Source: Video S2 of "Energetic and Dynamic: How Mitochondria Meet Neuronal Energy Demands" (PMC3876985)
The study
The Primer reviews how mitochondria move, change and are removed in neurons, and comments on a separate study of mitochondria in axons of living mice. It also illustrates image-based techniques used to measure mitochondrial dynamics in neurons.

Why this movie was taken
It is an example of one of those techniques, time-lapse imaging with a photoconvertible protein. A cortical neuron expresses Kikume green-red targeted to mitochondria. Mitochondria with unconverted protein emit green and those with photoconverted protein emit red, so individual mitochondria can be followed through the series; where both signals are present at the same place the colour is yellow to orange. It is a single two-colour panel on a dark background. No drug treatment or mutation is mentioned. The species, the part of the neuron shown, the frame interval, total duration and scale are not given, and no clock or scale bar is visible in the two frames supplied.

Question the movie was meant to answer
How do the green- and red-emitting mitochondria behave over time in position, shape and colour, and what, if anything, happens between them?

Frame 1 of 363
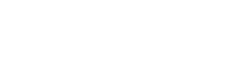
A cortical neuron spreads its mitochondria through long, thin processes, where they supply ATP and buffer calcium far from the cell body. From other work, kinesin and dynein carry them along microtubules via Miro-TRAK adaptors, while many stay docked. When two meet, mitofusins and OPA1 can fuse their outer and inner membranes and mix their contents, and Drp1 divides them again. Kikume probes this because light converts it irreversibly: converted protein appearing in an unconverted mitochondrion, with unconverted protein passing the other way, would indicate that they had shared contents. Contact or overlap alone would only superimpose the two signals.

At the start the mitochondria are separate organelles, strung in a sparse, gently curved row that probably follows one neurite, perhaps an axon, though the process itself is barely visible. One elongated mitochondrion carries almost entirely converted Kikume, so it was probably the one targeted by light. On one side lie a small, rounded mitochondrion and, farther along, an elongated one, both mainly unconverted. On the other side, a short mitochondrion holds both forms, from partial conversion, earlier fusion or unresolved overlap. Clear gaps separate the converted mitochondrion from these neighbours, so any exchange now requires one to travel or extend. A single frame cannot show which are moving.

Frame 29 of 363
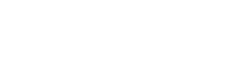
A second unconverted mitochondrion has travelled into view along the neurite and met the elongated unconverted one, showing that mobile and stationary mitochondria share this track. It enters from the far end, reaches its neighbour about midway through the interval, then advances across it. The brightest Kikume signal shifts from the resident's far end to its near end, leaving a dimmer tail, as expected if a compact mitochondrion is sliding alongside a docked one. Motors on microtubules probably drive this run, but with the cell body out of view its direction cannot be called anterograde or retrograde, so neither kinesin nor dynein can be singled out.

Because both partners carry unconverted protein, the probe cannot tell overlap from fusion here. The traveller is heading toward the converted mitochondrion, where exchange would be detectable. That one and its nearest neighbours barely shift, consistent with docking, and the gaps between them remain.

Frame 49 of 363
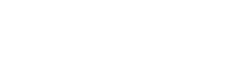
The travelling mitochondrion has passed its elongated neighbour and pulled free, leaving the resident close to where it was docked. First the pair stretched into one continuous body as the traveller's leading end crept forward. Then the link thinned and broke, with a short trailing bend on the traveller, and it moved off faster. That slow advance followed by release suggests a brief tether or drag during contact, overcome by motor pulling.

Both are dimmer apart than when stacked, which favours summed signal from two organelles lying side by side. Transient "kiss-and-run" fusion, known from other cells, or Drp1-driven division of a fused pair could look similar, and matching unconverted Kikume cannot separate these. Faint converted signal flickering in the pair is too brief to count as exchange.

The traveller now approaches the small unconverted mitochondrion, which lies between it and the converted one. The converted mitochondrion stays docked and unmixed.

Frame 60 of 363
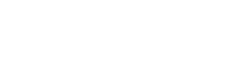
The travelling mitochondrion keeps moving along the neurite under probable motor power and now sits just short of the small unconverted one, with a narrow gap still between them. It covers the most ground early on, straight after pulling free of the resident, then settles to a slower but steady advance without reversing. Motors working against other cargo or a weak tether could slow it, but so could a change in track geometry.

The traveller brightens by about 40% over the interval without becoming shorter, while its neighbours do not. It has more likely come into better focus than gained protein, because it touches no other visible mitochondrion. Converted Kikume appears in it briefly midway, then fades, so this is not exchange.

The resident it left behind stays put. The converted mitochondrion and the small one creep slightly the same way as the traveller, so "docked" here probably means loosely anchored rather than immobile. The converted mitochondrion remains unmixed.

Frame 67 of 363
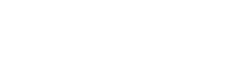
The travelling mitochondrion has caught up with the small unconverted one and joined it end to end, making its second encounter along this neurite. It approaches gradually, closes the last gap in a quicker step about midway, then nearly stalls in contact. The small mitochondrion shifts slightly ahead, in the traveller's direction, so it may be pushed or tethered, or may be extending.

The pair now reads as one tapered body, but its leading end ends up thin and dim while most Kikume stays in the traveller. That fits two touching organelles, though a fused mitochondrion with a thin end could look the same. Matching unconverted protein again hides any exchange.

The converted mitochondrion dips back slightly, then creeps toward the pair while the resident and partly converted mitochondria hold position. It is therefore moving itself, probably by short motor pulls. This reverses its earlier creep and narrows the gap, but it remains separate and unmixed.

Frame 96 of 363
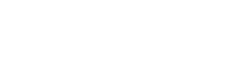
The travelling mitochondrion has resolved its second encounter by splitting from its partner. The joined pair first draws in: the thin leading end is pulled back into one compact, brighter body, which holds nearly still for about half the interval. It then lengthens slightly and, in a quick step, a bright mitochondrion appears ahead, leaving a small, dim one behind, and then almost stalls.

The bright and dim parts have thus swapped order. The dim one now lies nearly two of its own lengths behind where the small mitochondrion sat before contact, so it was probably dislodged as well as passed. It emerges about as bright as it went in, as expected if the traveller slid over it, their signals summing while stacked. Fusion followed by uneven, Drp1-driven division would look similar, and matching unconverted Kikume cannot decide. The pause before release resembles the first encounter, so contact probably slows motor-driven transport again.

The faint converted signal in the dim mitochondrion varies and has no visible source, so it is not evidence of exchange. The converted mitochondrion jitters back and forth without net travel. The gap has narrowed because the bright one advanced, but no contact has occurred.

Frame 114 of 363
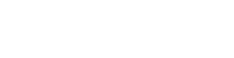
The travelling mitochondrion resumes its run toward the converted one in a stop-and-go fashion. It takes a short step off its former partner, holds nearly still for most of the interval, then jumps ahead in one quick step at the end, roughly halving the remaining gap. The small, dim mitochondrion stays behind as the separation widens, as expected of a docked organelle.

The traveller pauses with no visible overlap, which weakens my earlier suggestion that contact itself causes the slowing, although a tether too thin to see could remain. Motors probably disengage or work against each other, or an anchor briefly holds the mitochondrion; in other neurons, syntaphilin or local calcium acting through Miro can stop transport.

The converted mitochondrion shifts slightly toward the traveller late on, within its earlier range of creeping. The two remain separate, and neither gains the other's form of Kikume, so no exchange is detectable yet. The informative encounter is now close.

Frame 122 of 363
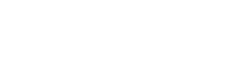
The converted and travelling mitochondria are now closing on each other from both sides, roughly halving the gap. The traveller takes one quick step at the start, then almost stalls. The converted mitochondrion first slips back slightly, away from it, then reverses and moves toward it in the last few frames, so it does most of the final closing. Its neighbours shift little, and if anything the other way, so this is its own movement rather than drift of the neurite.

Such a reversal fits opposing motors, with kinesin and dynein alternately winning, or recoil of an elastic anchor. A tether between the two could also draw it in, but none is visible. The converted mitochondrion is therefore only loosely docked.

A narrow dark gap still separates them and each keeps its own form of Kikume, so they show no detectable exchange. The small mitochondrion and the resident stay near their places, and converted signal in the resident only flickers.

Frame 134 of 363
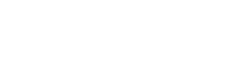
The converted and travelling mitochondria have made contact, the first encounter in which Kikume can report mixing. The converted mitochondrion does most of the closing: its rear end advances along with its front, so it is being carried rather than just extending. The traveller almost holds still until the gap closes around midway. In the last few frames, it too shifts inward and the pair shortens, with both signals now present at the junction. Opposing motor pulls could drive them together, and a tether formed on contact could help, but neither is visible.

The two signals share only this junction, while the outer ends still hold almost entirely their own form. Partly stacked organelles, or blur across a tight contact, explain that most simply. Mitofusin-mediated outer-membrane fusion could be starting, but full fusion should let free matrix protein spread through both. If these two later separate, each keeping the other's form would indicate exchange. The other mitochondria stay put, so this convergence is not drift.

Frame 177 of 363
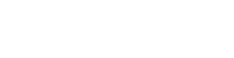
The travelling mitochondrion has slid onto the converted one and partly past it without visibly mixing, and the two have now merged again. In the first step the traveller moves quickly until their Kikume signals coincide along almost their whole length, which could have been mistaken for fusion. Around the middle, though, they shift apart lengthwise in swapped order: an end with mainly unconverted protein leads and an end with mainly converted protein trails, both signals sharing only the middle. Had their matrices been freely continuous, those ends should have blended, so the first merger was most likely stacking. This supports reading the traveller's earlier encounters as passing too.

Late on, the converted mitochondrion moves quickly back onto the traveller, which creeps only a little, suggesting motor pull or a tether between them. The nearly even signal now could be a second stacking or the start of fusion. Lasting uniformity, or daughters each carrying both forms, would favour fusion. The other mitochondria remain docked.

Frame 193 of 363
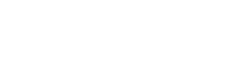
The second merger also comes undone, so the converted and travelling mitochondria were most likely stacked again rather than fused. For about the first half they stay almost fully superimposed, shifting only slightly. The converted mitochondrion then slides out ahead, in the traveller's original direction, and its exposed end holds almost entirely converted Kikume while the traveller's far end stays mainly unconverted. In the last few frames the traveller catches up quickly and the two lie side by side, each still dominated by its own form. Brief contact with slight exchange remains possible, but a freely shared matrix is unlikely.

The pair has now moved about half a body length together while their order keeps changing. This suggests separate motor pulls joined by a loose, perhaps elastic tether; sharing one track could also keep them close.

The other mitochondria hold position. Converted signal in the partly converted one seems to switch ends from frame to frame, but its overall share stays near one third, clearly above that in the resident. It therefore probably does hold a stable mixture of both forms, and the switching is noise.

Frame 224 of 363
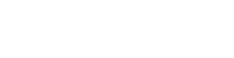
The converted and travelling mitochondria stay together and keep shuffling past each other, still without blending evenly. From side by side they become almost fully superimposed, yet the end holding almost only converted Kikume switches sides: it lies ahead, in the traveller's original direction, early on and again past midway, then appears behind in the last frames, where it lengthens and tilts off the shared axis. Between those positions, an edge rich in unconverted protein briefly reappears. A freely shared matrix should not sort itself this way, so stacking of a shorter traveller on a longer converted mitochondrion remains the best reading, though limited exchange within the overlap cannot be excluded.

The pair also creeps back slightly, against the traveller's original direction, while the small mitochondrion shifts slightly the other way, so this is not simple drift of the neurite. Opposing motors probably tug on loosely linked organelles. The traveller's long run has thus given way to local jostling.

Elsewhere, the mitochondria hold position, and the resident's faint converted signal fades, again consistent with flicker.

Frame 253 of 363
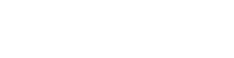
The travelling mitochondrion has slid out from the stack and now leads again in its original direction, with the converted one trailing behind it. Its unconverted end emerges in a quick first step. The rest is a slow pull: the leading end creeps forward while the trailing end first holds, then follows late on. Their small and partly converted neighbours shift slightly the other way, so the pair is moving itself.

The leading end thins, dims and tilts as the pair lengthens. Motors at the front are probably stretching the traveller against an attachment to its heavier or better-anchored partner, much as in its first encounter before release. A change in focus could also dim it.

Each outer end still holds mainly its own form of Kikume, with both signals only at the junction. This again favours contact or partial overlap over a freely shared matrix, though a brief, narrow exchange remains possible. The pair has not separated, so the clean test is still pending. Elsewhere, the mitochondria stay essentially docked.

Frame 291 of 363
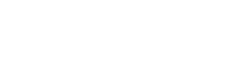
The travelling and converted mitochondria first separate, then rejoin and begin to mix: this is the first good evidence of fusion. The traveller pulls ahead early, leaving only a narrow gap or dim bridge by about a third of the way through. Its converted share of Kikume is then still about 0.15, the same as before the two first met. This clean test supports stacking without detectable exchange in the earlier mergers.

Converted signal starts to rise in the traveller at about frame 269, a few frames before it backs up onto its partner's end (273-274). A fine connection had therefore probably opened while they were still drawn apart. The converted share of the traveller's outer third then climbs to nearly half, while its partner's falls from about 0.95 to below 0.9 as unconverted protein enters. A reciprocal change beyond the junction is hard to explain by overlap. Mitofusins and OPA1 have probably joined both membranes, letting matrix protein diffuse through a thin neck, which would make mixing gradual. Untouched mitochondria brighten in parallel through display scaling, so the ratio is the safer measure.

The partly converted mitochondrion, docked until now, steps away from the pair by more than half its own length at 285-288. The small one and the resident shift only slightly.

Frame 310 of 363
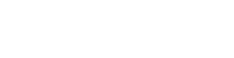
The joined mitochondria stay connected end to end and go on exchanging Kikume in both directions, which supports fusion. The converted share in the former traveller's outer third rises from about 0.50 to 0.62, while in its partner's outer third it falls from about 0.87 to 0.83. The pair stays about the same length. Simple sliding back into a stack, which shortened the pair before, therefore explains this poorly.

The ratio jumps from frame to frame, but no more than it does in the untouched, partly converted mitochondrion, so these jumps are probably imaging noise rather than flow or a connection opening and closing. Beneath them the change is gradual, as expected if matrix protein diffuses through a narrow connection, though other limits on diffusion are possible. A thin converted extension lying alongside the traveller is now less likely, because it would not bring unconverted protein into the far end of the converted partner.

The pair creeps slightly in the traveller's original direction while the small mitochondrion shifts the opposite way, so the two seem to move as one unit. They do not separate, leaving the daughter test pending.

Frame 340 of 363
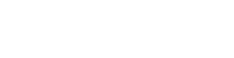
The joined mitochondria remain one continuous body, and their two halves grow steadily more alike, strengthening the case for matrix fusion. The converted share rises from about 0.62 to 0.67 in the former traveller's outer third and falls from about 0.83 to 0.77 in its partner's, so the difference between them roughly halves. Overall length hardly changes, so sliding back into a short stack does not explain the mixing. The reciprocal half of the exchange is now as clear as the first.

Single frames still jump around this trend, within the scatter seen in the untouched, partly converted mitochondrion. A slow approach to one ratio fits diffusion through a connected matrix, probably past a constriction; two closely aligned but unfused organelles would have no reason to converge. No division is visible, so the daughter test remains pending.

The small mitochondrion first creeps toward the pair, then steps about its own length in the same direction at 330-332, while the resident shifts slightly the other way. This argues against drift and suggests its anchoring is reversible, with a motor briefly winning over it.

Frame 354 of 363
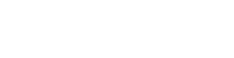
A second travelling mitochondrion has come in from the far end of the neurite and is passing the docked resident, much as the first did. It enters about a third of the way through, quickly overlaps the resident, and the two shorten into one bright, compact body. In the last step the brightest Kikume shifts to the end nearer the small mitochondrion, which extends past the resident's earlier edge and leaves a dimmer tail. Two organelles sliding past each other, probably under motor power, explain this best, but matching unconverted protein again cannot exclude fusion. The repeat in the same direction suggests that this neurite has ongoing traffic past a stable docked population.

The fused pair stays joined at nearly constant length. Its halves are now close in composition, with converted shares of about 0.71 and 0.78, so equilibration is nearly complete. The pair and its small neighbours dim together for a few frames just when the new stack is brightest, because the display is scaled to the brightest object; the pair's own ratio does not change, so no protein is lost. No division is visible, leaving the daughter test pending.

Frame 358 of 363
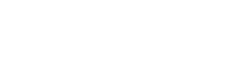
The second travelling mitochondrion is now drawing past the resident, repeating the first encounter's stretch before release. Its leading end advances steadily toward the small mitochondrion, while the trailing end shifts much less, so the compact stack lengthens by roughly a third and dims. By the end, a brighter leading part joins a dimmer trailing part through a faint waist. Motors are probably pulling the traveller off a docked partner, and the dimming fits two stacked signals spreading apart. They have not separated, and a fused body being stretched or beginning to divide would look similar. Converted signal at the resident's end, and beside the leading tip, appears too briefly to count as exchange.

The fused pair remains joined and nearly stationary, with converted shares near 0.72 and 0.79 in its two outer thirds. Frame-to-frame differences along the body lie within imaging noise, so over this short stretch the composition has not visibly changed, as expected of a matrix close to equilibrium. No division has tested the fusion.

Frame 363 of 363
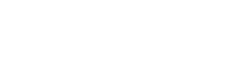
The second travelling mitochondrion has pulled free of the resident, completing the same pass, stretch and release as the first. The waist breaks about midway, at 360-361, as the leading part steps toward the small mitochondrion; the traveller then almost stalls just ahead of a clear gap, while the resident stays docked. Motors probably overcame a brief attachment, though division of a transiently fused pair remains possible because both carry mainly unconverted Kikume.

The fused pair stays joined at nearly constant length, and its two ends now have almost the same composition, with converted shares of about 0.73 and 0.75. Since mixing began they have approached this common value smoothly, with a time constant of roughly 30 to 40 frames. The remaining frame-to-frame variation is no larger than in the untouched, partly converted mitochondrion. Two unfused organelles lying close together should have kept distinct ends, as these did during the earlier stacking, so matrix fusion is by far the best explanation. The movie ends without division, so daughters carrying both forms never provide the final test.

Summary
Mitochondria in this neurite combine docking with transport, and encounters between them can end in passing or in fusion. Only frame numbers are available, so no speeds can be given. An unconverted mitochondrion entered by frame 29, passed the docked resident by frame 49 and the small mitochondrion by frame 96, leaving the small one nearly two of its own lengths behind its earlier place. It then advanced in steps, probably driven by microtubule motors. The converted mitochondrion moved to meet it, making contact by frame 134. From about 134 to 253 the two repeatedly stacked and slid past each other, yet their ends kept mainly their own forms of Kikume. They drew apart unmixed between 256 and 268. From about 269 converted protein rose in the traveller, which backed up end to end at 273-274, and unconverted protein entered its partner. The joined body kept its length to frame 363 while both ends converged on nearly one ratio, as expected if membranes fused and matrices connected. A second traveller entered at about 344 and pulled free of the resident at 360-361.

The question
Largely answered. Unconverted mitochondria either travel or stay docked, with occasional small steps, and the converted one jitters, then converges with a traveller. Overlap alone was not mixing: the pair looked almost uniform at frame 177, but after it drew apart the traveller's converted share was still about 0.15, as before contact. After 269 the shares in the two outer thirds moved from about 0.3 and 0.95 to 0.73 and 0.75, smoothly and reciprocally, in an elongated body of nearly constant length. This is very hard to explain without fusion and content exchange. Single-frame ratio swings match those of an untouched neighbour, and brightness changes shared by the whole scene come from display scaling, so neither is biology. No division occurs, so daughters carrying both forms are not seen. Encounters between two unconverted mitochondria cannot be classified.

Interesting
1. Long, repeated stacking gave no detectable exchange, whereas mixing began when the two were drawn out end to end, just before the visible gap closed. In cultured cortical neurons only about one contact in 14 leads to fusion (PMC4798454), so contact is clearly not enough. Tip contact may favour fusion, or repeated contact may raise its odds. Confidence is high for the order of events, low for the cause, from one pair. Test: score contact geometry against mixing in many pairs, using super-resolution imaging and mitofusin or OPA1 knockdown.

2. Mixing was gradual but orderly, with a time constant of about 30 to 40 frames. A narrow neck could set this rate, but without the frame interval it cannot be compared with free matrix diffusion. Confidence is high for the smooth approach, low for the neck. Test: record with a known interval, photobleach one half, and examine the junction by correlative electron microscopy.

3. Two travellers came from the same end and stretched before leaving the same resident (29–49 and 344–361). The resident may form brief tethers or obstruct the track; transient fusion is also possible. Confidence is moderate for the repeat, low for its cause. Test: convert the resident before encounters, label microtubules, and perturb syntaphilin, Miro or Drp1.

